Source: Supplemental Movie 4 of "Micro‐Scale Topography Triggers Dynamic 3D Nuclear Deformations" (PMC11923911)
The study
The authors culture adherent human cells on fibronectin-coated silicone (PDMS) microgrooves, an idealised mimic of the anisotropic topography of the basement membrane, and examine the shape, position and mechanics of the nuclei.

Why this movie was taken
It is one of two example recordings made to follow the cell outline and the nucleus together in live human umbilical vein endothelial cells (HUVECs). No drug treatment or mutation is stated for this recording. Red is CellMask, a dye for the cell membrane; blue is Hoechst, which labels DNA and so the nucleus. The grooves run vertically in the image and are 5 µm wide, 5 µm apart and 5 µm deep; they have no colour channel of their own. Single panel, live imaging on an inverted microscope with a 20X objective. One frame every 5 min; the printed clock runs from 00:00 to 00:45 h:min. Scale bar 20 µm.

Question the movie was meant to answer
How do the shape and position of the nucleus relate over time to the shape and movement of the whole cell on the grooves?

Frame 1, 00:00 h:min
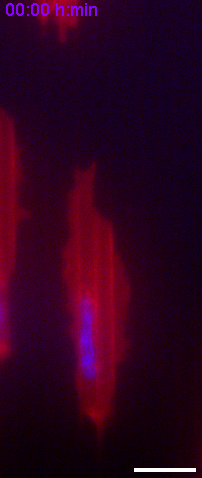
An endothelial cell reads the shape of its substrate through integrin adhesions on fibronectin. In cells on grooves generally, adhesions and actin bundles align with the ridges, so the cell elongates and migrates along them. The nucleus, stiffened by lamins and chromatin, is coupled to actin and microtubules through LINC complexes, and can be squeezed by groove walls or by actin pressing from above or the sides. The recording asks whether nuclear shape and position follow the cell's own shape and movement or are set more locally by the groove.

This HUVEC is already strongly polarised along the grooves, about 90 µm long and 20 µm wide, so it spans roughly two ridge-groove repeats. CellMask forms lengthwise streaks, probably where membrane folds down the groove walls and is seen edge-on. The Hoechst-labelled nucleus is about 27 µm long but only about 5 µm wide, far slimmer than the oval typical of flat culture. Its width matches one groove, so it has probably sunk into one, although depth is not resolved here. It lies off-centre, nearer the end that tapers to a thin tail; the opposite end is broader and stepped. That suggests a rear-positioned nucleus, but one frame cannot show direction of travel.

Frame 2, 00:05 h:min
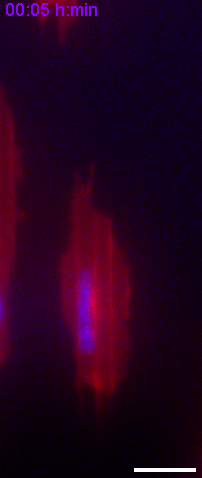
The cell is pulling in its tapered end, and the nucleus moves with it. That edge withdraws about 9 µm, leaving faint threads, probably retraction fibres still attached to fibronectin, and the nucleus slides about 8 µm the same way along the groove. A neighbouring cell's side spikes stay put, so this is not drift. The gap between nucleus and rear edge, about 12 µm in the nucleus's own lane, shrinks only slightly, which fits rear actomyosin contraction pushing the nucleus, though pulling from ahead through LINC complexes could look the same.

The opposite end does not advance: its narrow extension thins to two spikes whose tips hold while the membrane between them draws back about 5 µm. Leaving out spikes and tail, the cell body shortens from about 82 to 67 µm and becomes slightly wider behind the nucleus, so the nucleus ends up more central. This is contraction from both ends, stronger at the rear, and not yet net migration: the nucleus moves through a cell whose own centre hardly shifts.

The nucleus stays about 27 by 5 µm in the same lane although the cell has shortened by nearly a fifth, favouring local groove confinement over whole-cell shape. The CellMask streaks also hold their positions, supporting groove walls as their origin.

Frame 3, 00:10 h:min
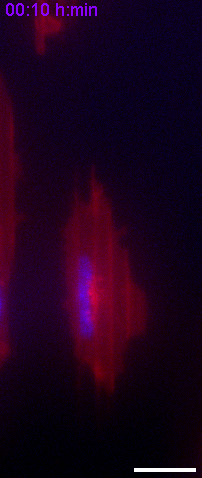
The nucleus keeps gliding along its groove, another 5–6 µm toward the broader end, although the foremost tip of the cell does not advance. In the nucleus's own lane the rear edge withdraws by about the same distance and stays roughly 10 µm behind it, whereas the central rear lanes next to it withdraw only about 3 µm. If rear contraction pushes the nucleus, it therefore acts lane by lane, not across the whole cell end. Forward pulling through LINC complexes could still drive it.

The cell meanwhile protrudes sideways: from the flank away from the nucleus it spreads a smooth lobe about 5 µm outward, probably an actin-driven lamellipodium reaching one groove or ridge width over. A CellMask streak remains where the old edge lay, consistent with a groove wall. The front also fills in around one spike while the adjacent lane retracts, so lanes behave semi-independently.

The nucleus stays about 27 by 5 µm and does not shift toward the new lobe: it translocates lengthwise while its lateral position and shape stay confined.

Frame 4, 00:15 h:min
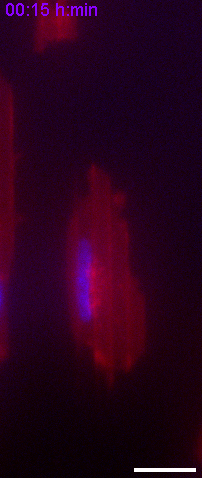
The nucleus keeps travelling along its groove, another 5 µm toward the front, holding a pace near 1 µm/min, while the cell around it reshapes unevenly. In the nucleus's lane the rear edge withdraws by about the same distance, which fits local actomyosin contraction or forward pulling through LINC complexes. The central rear lanes also retract, leaving a thin tail.

The side lobe stops widening but extends about 8–10 µm rearward along its lane, opposite to the nucleus. The lane just inside it does the reverse: its front edge fills in by roughly 10 µm, while the lobe's own front edge hardly moves. The cell has thus probably captured a new lane and spreads along it rearward only, while its neighbour grows forward. The groove axis guides both, as contact guidance predicts, but adjacent lanes choose opposite directions, and further sideways spread stops.

The nucleus, now near mid-length, remains about 27 by 5 µm and close to the opposite flank. The cell's mass shifts sideways without it, strengthening the case for lateral confinement. The CellMask-rich patch beside it, probably internalised dye in perinuclear vesicles, broadly accompanies it.

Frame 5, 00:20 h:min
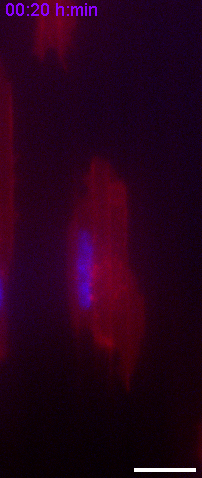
The cell is handing its rear from one set of lanes to another. The central lanes withdraw by about 6 µm, leaving a CellMask-bright edge, probably membrane bunched up by retraction, and only a faint thread behind. The newly captured outer lane instead pushes about 7 µm further rearward and tapers to a point. At the front, the tip advances about 2 µm and the notch on the same flank fills in, so that side is still lengthening both ways, as guided spreading would predict.

The nucleus keeps moving frontward but slows to about 3–4 µm. Its rear end moves more than its front end, so it may have shortened to about 25 µm, close to what I can resolve in this blurred signal. The rear edge in its own lane withdraws similarly, which still fits a push from behind. It neither widens nor shifts toward the growing flank, so lane confinement holds.

The perinuclear CellMask patch fades to a few puncta, suggesting vesicle dispersal or a focus change.

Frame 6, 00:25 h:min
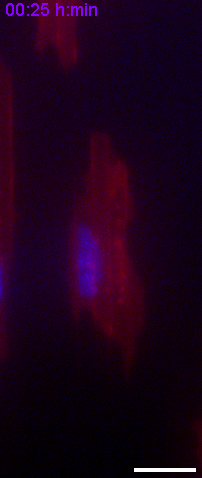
The nucleus begins to escape its lateral confinement. It widens from about 5.5 to 8 µm and shortens by about 2 µm to roughly 23 µm; all the added width is toward the growing flank, its outer edge holds and its front tip stays narrow. Its projected area grows by about a quarter, so part of it has probably bulged or climbed onto the adjacent ridge and flattened, perhaps drawn by actin-LINC coupling as the cell's mass shifts that way, or simply because wall squeezing eases. Rolling within the groove is possible too. Defocus alone should blur both sides, so it fits less well. The groove wall now looks like a barrier the nucleus can cross.

The cell and nucleus meanwhile part company lengthwise. The two front lanes extend about 6–8 µm, the central rear withdraws about 5 µm and the tail about 3 µm, ending the tail's rearward growth, so the cell's centre advances about 6 µm while the nucleus advances only 2–3 µm. Some resistance at the nucleus, perhaps the ridge it is mounting, may be slowing it. CellMask puncta, probably vesicles, now overlie its widened side, and others line up along a lane beyond it.

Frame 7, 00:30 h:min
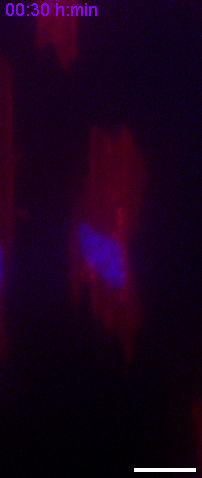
The nucleus is crossing out of its lane, rear end first. Its front tip barely moves and stays in the original lane, while its rear swings about 9 µm toward the growing flank. It now lies some 30° off the groove axis, spanning about three groove or ridge widths, which makes rolling within one groove an unlikely explanation for the earlier widening. It is about 22 µm long but roughly 11 µm wide, and its projected area is now nearly double that of the initial slim rod, so it has probably flattened over the adjoining ridge as wall squeezing eased, with the tip still held below.

The cell goes on advancing while the nucleus turns almost in place: the growing-flank front lane surges about 11 µm and broadens, the original front lane gains only about 2 µm, and the nuclear centre moves less than 3 µm lengthwise. Behind the nucleus, its old lane empties by about 9 µm, leaving a thin outer strand, and the tail withdraws 3–4 µm. Actin-LINC pulling toward the new mass, contraction behind, or both could swing the nucleus; front surge and swing fall in the same interval, so their order is not resolved. CellMask puncta, probably vesicles, now border both nuclear sides, perhaps displaced by it.

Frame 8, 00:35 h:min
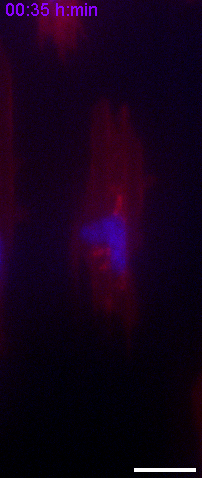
The nucleus is settling into the neighbouring groove while part of it still bridges back to the old one, bending it into an L. One arm, about 19 by 5 µm, runs along the new lane with straight sides. The other, about 10 µm long and dimmer in Hoechst, crosses toward the old lane. The two lanes lie about 10 µm apart, one groove repeat, so the long arm has probably sunk between walls while the crossing arm drapes thinly over the ridge; a focus difference could also dim it.

In the new lane the nucleus now reaches about 9 µm further frontward and its rear follows by about 5 µm, while the old-lane tip stays nearly still and now lags. The cell's front lanes gain 6–8 µm and its rear withdraws about 5 µm, so nuclear transfer accompanies whole-cell migration. Forward actin-LINC pulling or contraction behind remain possible. CellMask puncta, probably vesicles, gather in the bend's hollow.

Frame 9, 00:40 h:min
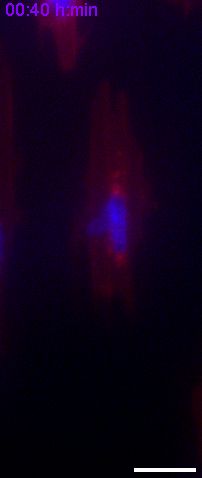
The nucleus is completing its transfer by drawing its contents out of the side arm and into the new groove. The main body, about 19 by 6 µm, glides another 6–7 µm frontward along its lane, while the arm shortens from about 10 to 6–7 µm. Its tip shifts about 2 µm toward the new lane but hardly moves lengthwise, so the body has slid past it: the L becomes a trailing side branch. The body brightens in Hoechst as the arm shrinks and dims, which fits chromatin packing into a taller, groove-filling body while a thin remnant drapes over the ridge, though refocusing could contribute.

The cell's front lanes gain about 5–6 µm, the central rear withdraws about 5 µm and the faint tail more. Nucleus and cell thus now advance at similar rates, by forward actin-LINC pulling, rear contraction or both. CellMask puncta, probably vesicles, leave the bend's hollow and now cap both ends of the nucleus, suggesting that the perinuclear cytoplasm has realigned along the new lane.

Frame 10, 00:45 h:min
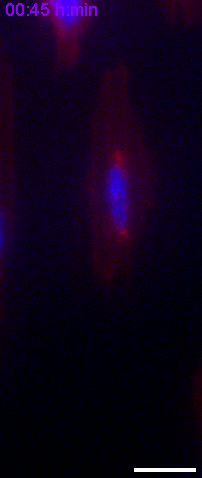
The nucleus has finished changing lanes: its side arm is gone, and a single rod about 20 by 6.5 µm lies along the new groove, leaving only a slight bulge on the old-lane side. The body lengthened by about 2 µm as the arm disappeared, so the arm's contents were probably drawn in rather than pinched off; no Hoechst-positive fragment remains behind. The cell's flank beside the former arm also withdraws about 4–5 µm, so loss of that hold may have helped release it.

Once free, the nucleus speeds up, its front advancing about 9 µm and its rear 7–8 µm, against about 6 µm for the cell's centre. Release of a tether, forward actin-LINC pulling or rear contraction could each explain this. The growing-flank front lane gains about 9 µm, the neighbouring lane about 3 µm, and the rear tail collapses. CellMask puncta still cap both nuclear ends.

Overall, groove walls bias nuclear shape and lane, and the nucleus deforms enough to cross a ridge. Cell and nucleus share a direction but not a schedule: the nucleus first glides while the cell's centre barely moves, then nearly stalls as the cell advances, and catches up only during and after the lane change.

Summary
This HUVEC migrates along the grooves, presumably by integrin adhesion to fibronectin, with protrusion ahead and contraction behind. At 00:00 its nucleus is a 27 by 5 µm rod, about one groove wide. From 00:00 to 00:15 the cell body first shortens from about 82 to 67 µm and spreads a lobe into a new lane, while the nucleus glides about 19 µm in its own lane, slowing from 1.7 to 1 µm/min. From 00:20 to 00:30 the cell advances at about 1.2 µm/min, but the nucleus slows to about 0.5 µm/min as it widens toward the growing flank and swings about 30°. It bends into an L across a ridge at 00:35, trails a shrinking side arm at 00:40 and is one rod, about 20 by 6.5 µm, in the next groove at 00:45. Overall it moves roughly 47 µm lengthwise and 10 µm, one groove repeat, sideways. Actin-LINC pulling and rear contraction both remain plausible drivers, since neither actin, adhesions nor forces are labelled.

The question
The movie answers partly: cell and nucleus travel the same way but out of step. The nucleus moves 19 µm by 00:15 while the cell's centre moves about 6 µm; then the cell moves about 12 µm from 00:20 to 00:30 while the nucleus moves 5 µm; afterwards both advance. Sideways the nucleus lags, as the lobe appears at 00:10 but the nucleus starts to shift only at 00:25 and is transferred by 00:45. Nuclear shape follows cell length poorly: it stays rod-like while the cell shortens (00:00–00:15), then deforms most at a nearly constant cell length of 70–77 µm (00:25–00:40), so the groove seems to set shape locally. The companion HUVEC recording differs: its nucleus also shifts one groove repeat sideways and becomes broad, but as the cell shortens, and is slim again when the cell lengthens. Coupling is thus variable, not absent. This is one cell, without depth information or a flat control. The grooves are inferred from lengthwise streaks about 5.3 µm apart, which also continue over cell-free substrate. Causation is untested.

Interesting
1. Largely reversible nuclear deformation. The projected area nearly doubles by 00:30 (about 96 to 180 µm²) and is back near its starting value by 00:45, leaving no visible Hoechst-positive fragment, although the final rod is shorter and wider than the first. Flattening over the ridge followed by elastic recovery or renewed squeezing by the walls would fit. The nucleus also speeds up as its arm disappears; in cancer cells migrating through narrow pores and collagen, speed peaks accompany recoil of the deformed nucleus (PMC6627020). Confidence is high for the shape change, moderate to low for the mechanism. Confocal stacks, lamin A/C knockdown and envelope-rupture reporters would test it.

2. CellMask puncta track the nucleus and may precede it. A row lies in the destination lane at 00:25, before the nucleus arrives; puncta then sit in the L's hollow (00:35) and cap both nuclear ends (00:40–00:45), as they often do in the companion recording. They may be endocytic vesicles on microtubules near the centrosome, or cytoplasm displaced by the nucleus. Confidence is low on identity. Endosome, Golgi and centrosome markers plus nocodazole would separate these.

3. Grooves may give an axis but no direction. The left neighbour's nucleus moves the same way as this cell's, by about 27 µm, whereas the upper neighbour advances the opposite way, its nucleus entering view at 00:40. A spike on the left neighbour's flank stays fixed to about 1–2 µm, arguing against drift. Isolated HUVECs on such grooves show no directional bias in other work (PMC9120158). Confidence is moderate because these neighbours are cropped. Wider-field tracking with fiducial beads would test it.

